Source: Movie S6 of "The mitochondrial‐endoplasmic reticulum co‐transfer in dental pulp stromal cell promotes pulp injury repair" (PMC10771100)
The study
The authors co-culture healthy dental pulp stromal cells (DPSCs) with LPS-injured ones, or implant healthy cells into injured rat molar pulp, and test whether mitochondria pass between cells and whether contact between mitochondria and the endoplasmic reticulum (ER) matters for this. They change that contact by lentiviral silencing or overexpression of Mitofusin 2 (Mfn2), a protein that links ER and mitochondria.

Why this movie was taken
It is the Mfn2-overexpression condition ("Mfn2-oeRNA") in a set that also has unmodified and Mfn2-silenced DPSCs. Cultured DPSCs were imaged live by confocal microscopy. Red is taken to be mito-mRFP, the paper's mitochondrial label; it shows where mitochondria are, not their activity. Single panel, one colour. The methods give a 15 s observation interval for live imaging; no clock or scale bar is visible in the first and last frames. The caption does not say whether the cells are human or rat.

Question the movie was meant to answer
How are mitochondria distributed, and how do they move, in a DPSC overexpressing Mfn2?

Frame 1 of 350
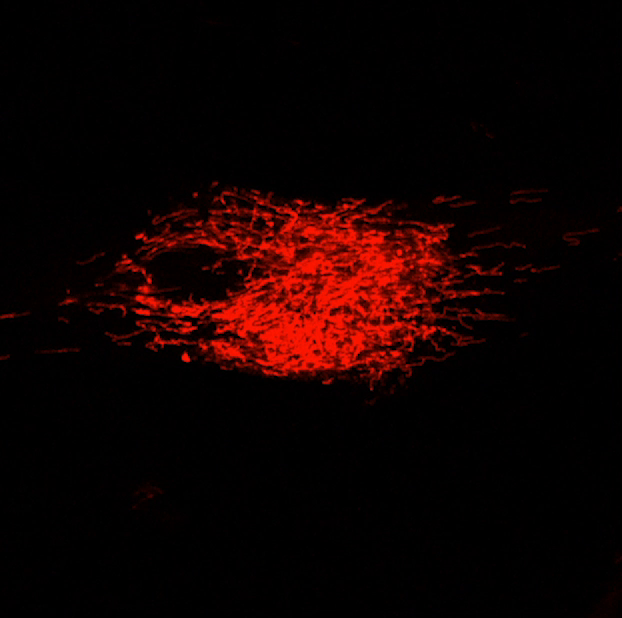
A dental pulp stromal cell distributes its mitochondria by balancing transport, fusion, fission and anchoring. In mammalian cells generally, kinesin and dynein carry mitochondria along microtubules through Miro/TRAK adaptors, while contacts with the ER help set where they divide and exchange calcium and lipids. Mfn2 sits on the outer mitochondrial membrane and on the ER. It drives mitochondrial fusion and also binds Miro and TRAK. It is widely described as an ER-mitochondria tether, although an electron-microscopy study found more contact when it was lost [PMC3460865]. Overexpressing it could therefore lengthen mitochondria, change their ER contact, alter their traffic or, as reported for strong overexpression, cluster them beside the nucleus [PMC9076876, PMC9568670]. The ER is unlabelled, so contacts cannot be seen directly.

At the start, the cell keeps most of its mitochondria in a dense mass to one side of an oval mitochondria-poor area, probably the nucleus, with thinner strands wrapping around it. At both ends of the cell, separate thread-like mitochondria lie along the long axis, as expected if they follow microtubules running into the cell's extensions. Their length suggests fusion outweighs fission, which fits excess Mfn2, but needs the control cell for comparison. The central mass is too crowded to tell a fused network from overlapping threads, so the sparse peripheral mitochondria will report movement best.

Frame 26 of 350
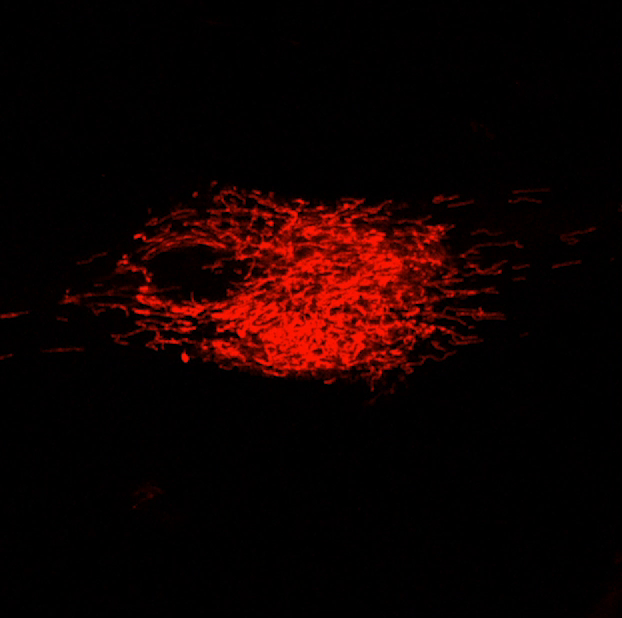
The cell keeps its overall mitochondrial layout while individual peripheral mitochondria move independently. The dense mass and the probable nuclear area stay in place, so the local shifts are not whole-cell drift. In the extension beyond the mass, one thread slides outward by about three-quarters of its length, opening a gap from a short mitochondrion that stays put. They could have separated by fission, or merely lain end to end. At the opposite end, a lone thread shifts slightly inward toward the cell body. Movement in both directions along the long axis fits microtubule motors, with neighbours probably anchored or paused. Excess Mfn2 therefore has not immobilised every mitochondrion.

Near the nuclear end, a strand now looks more continuous, through fusion, stretching or a small focus change. Inside the mass, threads rearrange locally without net redistribution. The image is held until frame 26, where it changes once, probably one 15 s acquisition step, so playback does not give true speed.

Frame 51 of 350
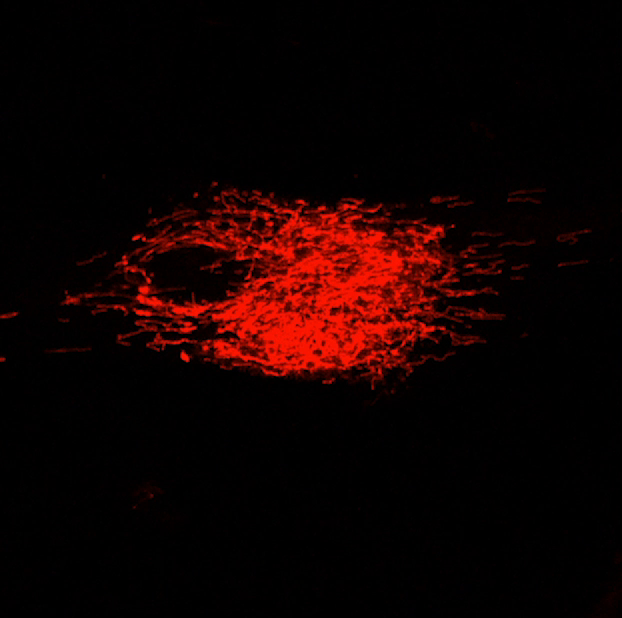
The cell continues to move mitochondria both ways along its extensions, and one long thread now appears to divide. Beyond the dense mass, a thread that was continuous at frame 26 is now two pieces, the inner one near its old position and the outer one further along the same line. Together the pieces are about as long as the parent, which fits fission followed by motor-driven outward transport better than a faded middle. Two overlapping threads pulling apart could still look the same. If it is fission, excess Mfn2 has not shut division down.

In the same extension, one lone thread slips outward while the looped mitochondrion and an outer pair slip inward. At the opposite end, one thread moves toward the cell body and two others slide away from it. Such opposite shifts rule out whole-cell drift and fit separately regulated kinesin and dynein.

The mass stays in place and looks denser, more likely from a small focus or signal change than from new mitochondria. A faint thread that already lay over part of the probable nuclear area extends only slightly.

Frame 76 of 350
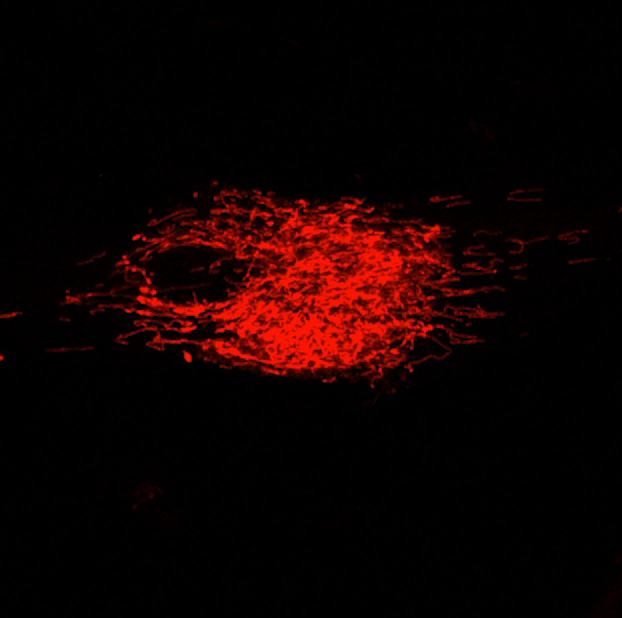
The cell keeps reshaping its mitochondria as well as carrying them along its extensions. In the extension beyond the dense mass, the outer piece of the thread that appeared to divide earlier has moved further out, and a bright hook now sits at its inner end. Hook and piece together are nearly twice as long as the piece was before, so bending alone cannot explain it. More likely a second mitochondrion has met its end, or one has come into focus beneath it. A lone thread farther out also slips outward, while the looped mitochondrion beside it stays nearly in place and changes shape.

At the lower edge of the mass, a thin strand now arcs back toward a neighbouring bundle, making an open loop. Tip-to-side fusion, which Mfn2 promotes, could produce this, but so could bending, overlap or a stretch of the thread coming into focus.

The faint thread over the probable nuclear area lengthens markedly and now spans most of it, probably by sliding or by coming into focus above or below the nucleus. At the nuclear end, one lone thread edges inward and most others barely move. The mass stays put, so this is local remodelling, not redistribution. The image changes only once, so all of this probably reflects one acquisition step.

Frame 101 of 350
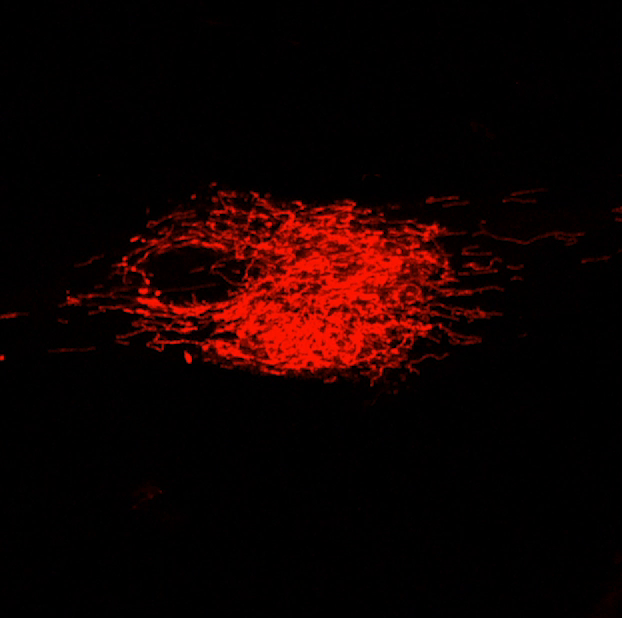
The cell now appears to join peripheral mitochondria as well as move them. In the extension beyond the dense mass, the hook has straightened, and a short neighbouring thread, the hooked outer piece and the looped mitochondrion now lie in one long, wavy line. End-to-end fusion, which Mfn2 promotes on the outer membrane, could produce this. Ends that merely touch or overlap would look the same. The inner piece left by the apparent division at frame 51 is not part of this line: it stays folded beside the mass, so that division has not been undone.

The open loop at the lower edge of the mass has come apart, leaving its strand with a free end. That weakens the tip-to-side fusion reading and favours bending, overlap or a focus change, unless a brief join has divided. Beside the probable nucleus, two threads now meet in a V.

Farther out, the lone thread slips outward again while one of the outer pair edges inward. Bright mitochondria also enter the view at the far end, from farther along this extension or from a neighbouring cell. A ring sharpens inside the mass, perhaps a curled mitochondrion or one wrapped around a vesicle. The mass stays put. The joining fell within one acquisition step and was not itself captured.

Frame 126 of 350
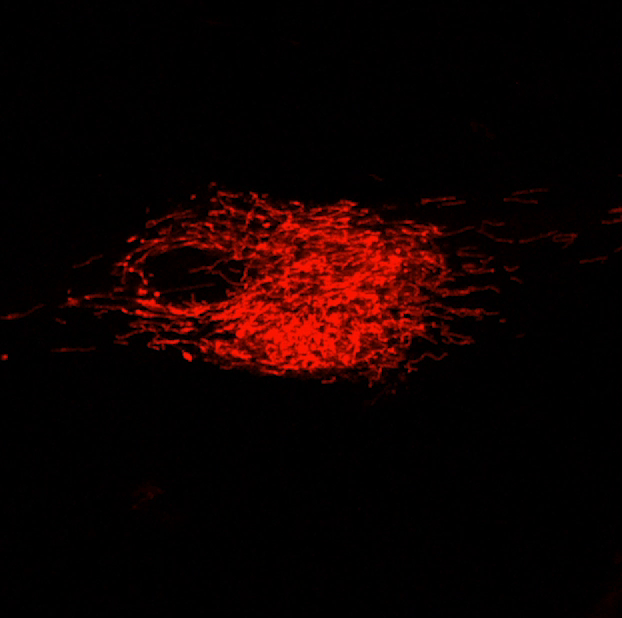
The cell separates part of the long peripheral line again, but not all of it. In the extension beyond the dense mass, a short gap now lies about where the hook had met the straight outer piece. The former hook stays with the short neighbouring thread as an inner unit. The straight piece, back to its earlier length, stays against the looped mitochondrion as an outer unit. A brief fusion followed by fission could explain the parting, but ends that touched and let go fit equally well. Beside the probable nucleus, a short rod reaches the apex of the V, making a three-way junction, as fusion would, although overlap in depth remains possible.

The lone outer thread, several strand tips and the outer half of the mass all shift toward the nucleus by a similar small distance. That common step suggests local contraction of the cytoplasm or recoil rather than a dynein run on each mitochondrion. The nuclear side barely moves, so whole-cell drift is unlikely. At the far nuclear end, one thread reaches much further toward the cell body, which does fit individual transport or extension.

The mass looks dimmer, showing more separate threads, and its ring fades. Focus or bleaching explains this better than mitochondrial loss. The image changes only once in this interval.

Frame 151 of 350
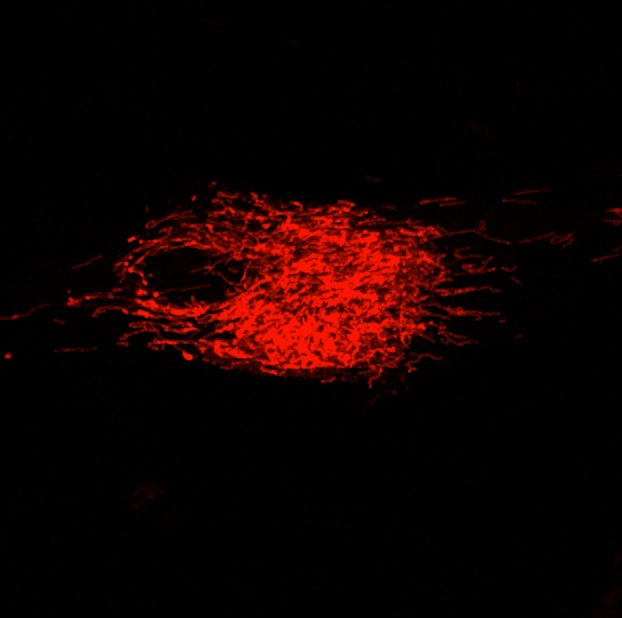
The cell keeps carrying single mitochondria while most of its network stays put. The lone thread far out in the extension beyond the dense mass now slides outward by about half its length, reversing its last small inward shift. In mammalian cells such runs toward the periphery usually reflect kinesin prevailing over dynein on the same cargo. At the nuclear end, one long thread and a small round mitochondrion edge toward the cell body. The mass and several neighbouring threads do not shift with them, so drift is unlikely.

The two units that parted earlier remain apart, but the inner one now meets a strand that reaches out from the mass, making another continuous line. Fusion or simple end contact could do this. Both units also fold: a small loop appears near the middle of the new line, and the outer unit's tip folds more tightly. Slack after release of tension, or opposing pulls along an anchored thread, could do this. A strand below the mass also shortens and bends.

The mass looks slightly sharper, probably from focus. The image changes only once, so these changes again probably reflect one acquisition step.

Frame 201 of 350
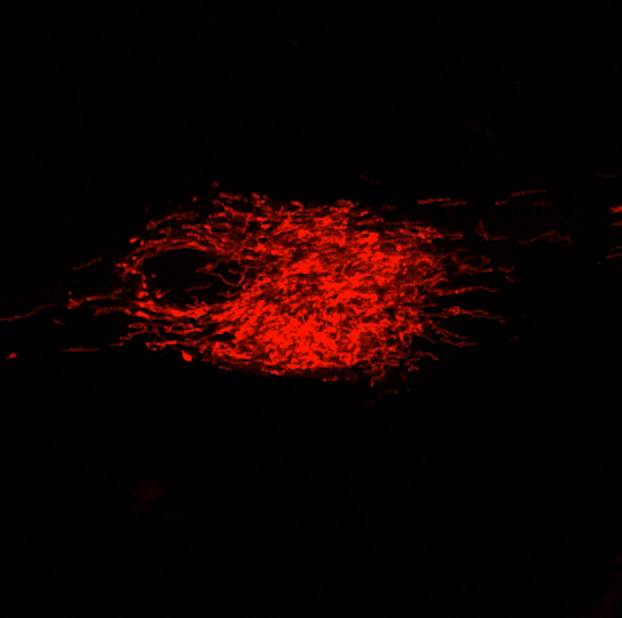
The cell now appears to divide two mitochondria and to let go of a third contact. In the extension beyond the dense mass, the lower of the outer pair breaks into a short inner stub and a longer outer fragment, which slides outward while the stub edges inward. The two lengths add up to the parent, as fission would give. Over the probable nuclear area, the long faint thread also parts in the middle. Both gaps appear in the intermediate image, when the mass is brightest, and persist into the next, so focus loss is a poor explanation. If they are real, division continues despite excess Mfn2.

Between the mass and the inner unit a clear gap opens near where the two had met at frame 151. Undoing that recent contact explains it as well as a new fission, leaving the unit as a bent fragment.

The outer unit's tight coil loosens into a wavy thread, so the coil was reversible. The outermost lone thread slides outward again, toward the edge of the view, while at the nuclear end a thread and the small round mitochondrion edge inward.

The mass stays in place but dims by frame 201; having recovered before, this is more likely focus than mitochondrial loss. The image changes twice here, at frames 176 and 201, so these changes span two acquisition steps.

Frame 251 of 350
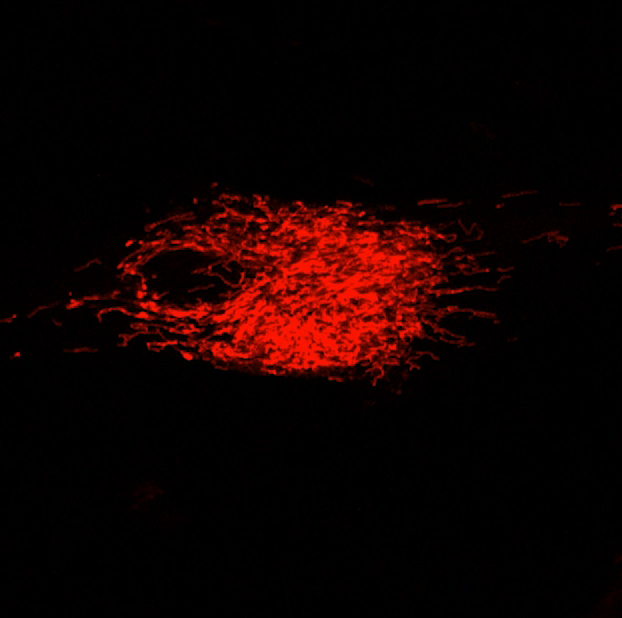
The cell exports the fragment released by the apparent break at frame 201, and another long thread now seems to part. In the extension beyond the dense mass, that outer fragment slides outward by more than its own length, while its sister stub stays behind and becomes shorter and rounder. Kinesin-driven transport of one product of a division would look like this, so motors can still carry a mitochondrion far despite excess Mfn2. The intact upper thread of the former pair drifts inward at the same time, so the two rows move in opposite directions.

At the nuclear end, the thread leading out of the cell shows a clear gap, with its inner piece shifted toward the cell body. Fission followed by inward pulling fits, although a stretch leaving focus would look similar. The nearby round mitochondrion continues inward, and one strand tip curls into a hook. Over the probable nuclear area, the gap in the broken thread widens, as expected of two separate mitochondria.

The bent fragment folds into a zigzag and retracts toward the mass, while the neighbouring wavy thread coils again at its outer end, probably from slack or opposing pulls.

The mass stays put and brightens again, supporting focus rather than mitochondrial loss. The image changes twice here, at frames 226 and 251.

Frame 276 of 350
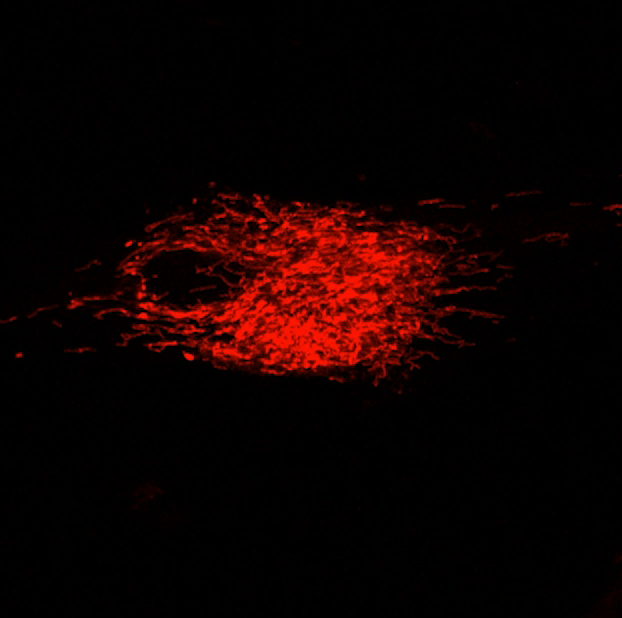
The cell keeps exporting the outer fragment while neighbouring threads reverse or relax. In the extension beyond the dense mass, the fragment slides outward again by about half its length, which fits sustained kinesin-driven transport. Its sister stub slips slightly inward, so the gap between them keeps growing and the break has not been repaired. The intact upper thread beside them shifts slightly outward, reversing its last step. At the edge of the view, the bright mitochondria seen since frame 101 extend a little inward.

The wavy thread loosens its outer coil, and the curled strand beside the probable nucleus opens out. Such repeated coiling and uncoiling suggests changing tension on flexible mitochondria rather than permanent remodelling. The zigzag fragment stretches and fades near the mass, through a focus change, movement or both. At the nuclear end, the round mitochondrion creeps inward.

The mass stays put but dims again, probably from focus. The image changes only once, so these changes probably reflect one acquisition step.

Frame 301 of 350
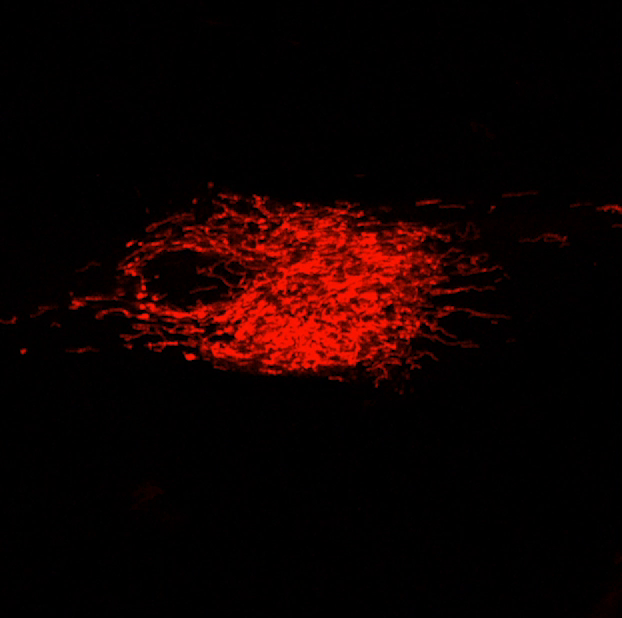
The cell interrupts its outward transport far from the mass while mitochondria nearer the mass slide past one another. The exported fragment no longer advances, while its sister stub, the intact upper thread and the bright mitochondria at the edge of the view slip inward by a small fraction of their length. The outward run has at least paused, which fits dynein taking over from kinesin, or recoil of a stretched process.

Closer in, a straight strand at the mass edge reaches further outward past a short mitochondrion that was already beside it and edges slightly inward. The strand's thicker part was two parallel mitochondria at frame 201, so it probably lengthens as they slide apart rather than by growth. Just above, a short thread moves back until it meets the tip of another strand, a contact that could be fusion or touch. Opposite movements within one extension argue against drift.

The zigzag fragment at the edge of the mass is sharp again, so its earlier fading was at least partly focus. At the nuclear end, the round mitochondrion continues inward, so its directed movement also persists despite excess Mfn2.

The mass stays put and looks slightly brighter. The image changes only once, so this probably reflects one acquisition step.

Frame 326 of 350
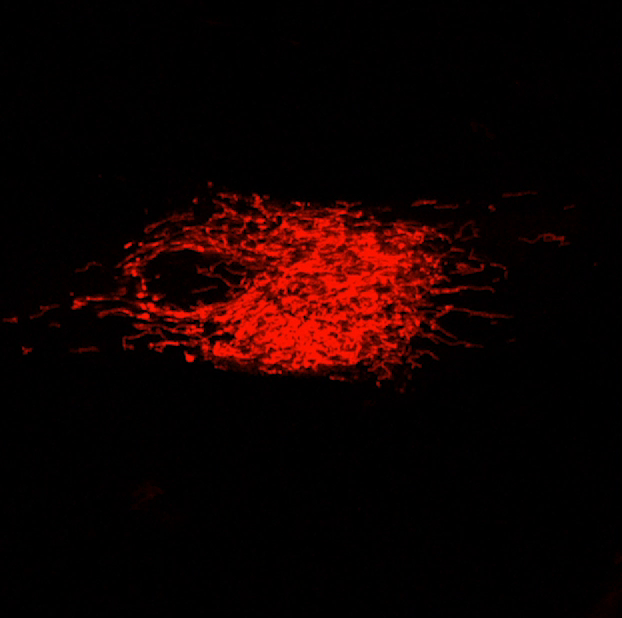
The cell now shifts several peripheral mitochondria inward at both ends. At the nuclear end, the round mitochondrion creeps further toward the cell body and becomes irregular, so it may be a short tubule seen end-on or curled, and two nearby threads edge the same way. In the opposite extension, the paired threads nearest the mass slip back toward it while the intact thread farther out barely moves. The exported fragment shortens to about half and lies slightly further in, through reversal, tilting or focus. Opposite directions at the two ends rule out drift and fit dynein-driven transport, though recoil is possible.

The bright mitochondria at the edge of the view and a faint one beside them vanish together. A fast outward run could carry them out of view within one step, but focus loss is possible, so this cannot be counted as resumed export.

Near the mass, the zigzag fragment opens into an arch. The short thread that had met a strand tip at frame 301 is separate again and bends sharply, so that contact did not last. The straight strand reaches slightly further out, and the short mitochondrion beside it stays in place. The mass stays put. The image changes only once, so the order of these changes is hidden.

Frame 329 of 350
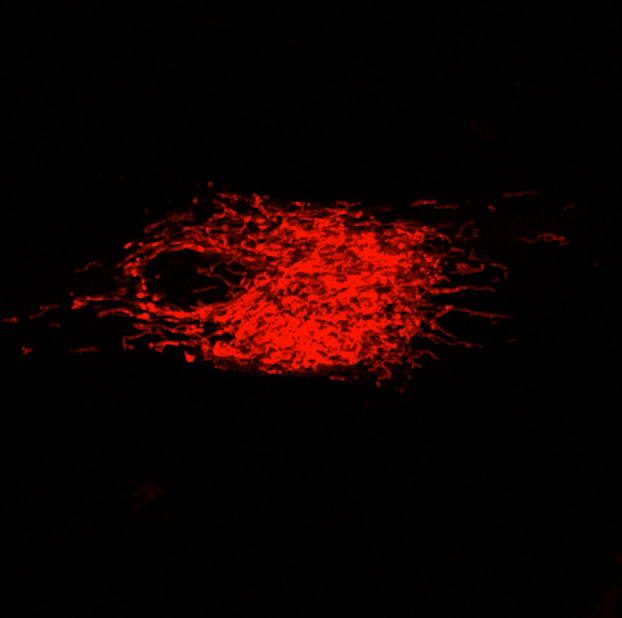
The cell's mitochondria show no visible change here: the peripheral threads at both ends, the strands beside the probable nucleus and the dense mass all keep the same positions and shapes. Even the fine texture of the mass is unchanged, so this is most likely the same acquired image held during playback. The stillness therefore does not show that transport has paused or that excess Mfn2 has anchored the mitochondria. Nor does it test whether the inward shifts seen at frame 326 continue, or whether the outermost mitochondrion left the view or only lost focus.

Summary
A dental pulp stromal cell positions its mitochondria through motor transport, anchoring, fusion and fission. This cell held most of them in a dense mass beside the probable nucleus from frame 1 to frame 329, while sparse threads in its two extensions moved and changed shape. Threads moved both ways along the long axis by frames 26–51, fitting kinesin and dynein on microtubules. One thread appeared to divide at 51. Other threads lined up into one long line by 101, and part of that line parted again at 126. By 201 two more mitochondria appeared to divide, one in the extension and one over the probable nucleus, and a third gap appeared at the nuclear end by 251. Threads coiled and uncoiled between 151 and 276. A lone thread moved outward in most steps until it reached the edge of the view at 201. A fragment from one of the breaks then moved outward until 276 and stalled at 301. At the nuclear end, a round mitochondrion crept inward until 326. At 126 the outer half of the mass shifted slightly toward the nucleus. Brightness changes in the mass were probably focus. The movie contains 14 images, each held for about 25 frames, so at 15 s per acquisition it covers a little over three minutes.

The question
The movie answers partly. In this cell, mitochondria concentrate in a stable mass beside the probable nucleus, with threads aligned along both extensions (frames 1, 76, 151, 276, 329). Single peripheral mitochondria move independently in both directions (26, 51, 251, 276), some persistently, while many neighbours stay put. Mfn2 overexpression, if effective here, therefore did not stop transport or prevent apparent separations. In the companion movies, the unmodified cell spreads its mitochondria along one side of the nucleus and into long processes, and the Mfn2-silenced cell keeps them at both nuclear poles. Isolated threads look longer here than in either, as excess fusion would predict. Strong Mfn2 overexpression has been reported to cluster mitochondria beside the nucleus [PMC9076876], which would fit the dense mass. However, each condition shows one main cell at different brightness, without a scale bar or ER label, so neither difference can be assigned to Mfn2. The mass is too crowded to resolve, and images 15 s apart can miss fast runs and brief fusions. No transfer into another cell is visible.

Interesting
First, mitochondria that met had different fates. Some contacts lasted one or two images (76–101, 151–176, 301). The straight thread and looped mitochondrion in the extension stayed together from 101 to the end, as did a three-way junction beside the probable nucleus from 126. In HeLa cells, fusion and fission can follow each other within a minute [PMC3359327], and mitofusins can also hold membranes together without fusing them [PMC9568670]. The short contacts could be kiss-and-run or touching, the long ones fusion or tethering. My confidence is moderate that the contacts differ in duration and low on their nature. Photoactivated matrix GFP, with faster z-stacks, would show whether contents mix.

Second, the products of one apparent division behaved differently: the outer fragment travelled outward by more than twice its own length while its sister stub stayed and rounded up (201–276). Motors may have been active on only one daughter, or division may have freed it from an anchor. My confidence in the movement is high and in the cause low. Labelling Drp1 and the ER together with mitochondria would show whether fission released it at an ER contact.

Third, the round mitochondrion moved steadily toward the cell body (126–326), while the thread near it stopped advancing at its inner end and shortened by about a third. A simple retraction of the whole extension would move both alike, so individual dynein transport is more likely for the round one, although tilting or focus could shorten the thread. Labelling microtubules and membrane, then inhibiting dynein, would test this.

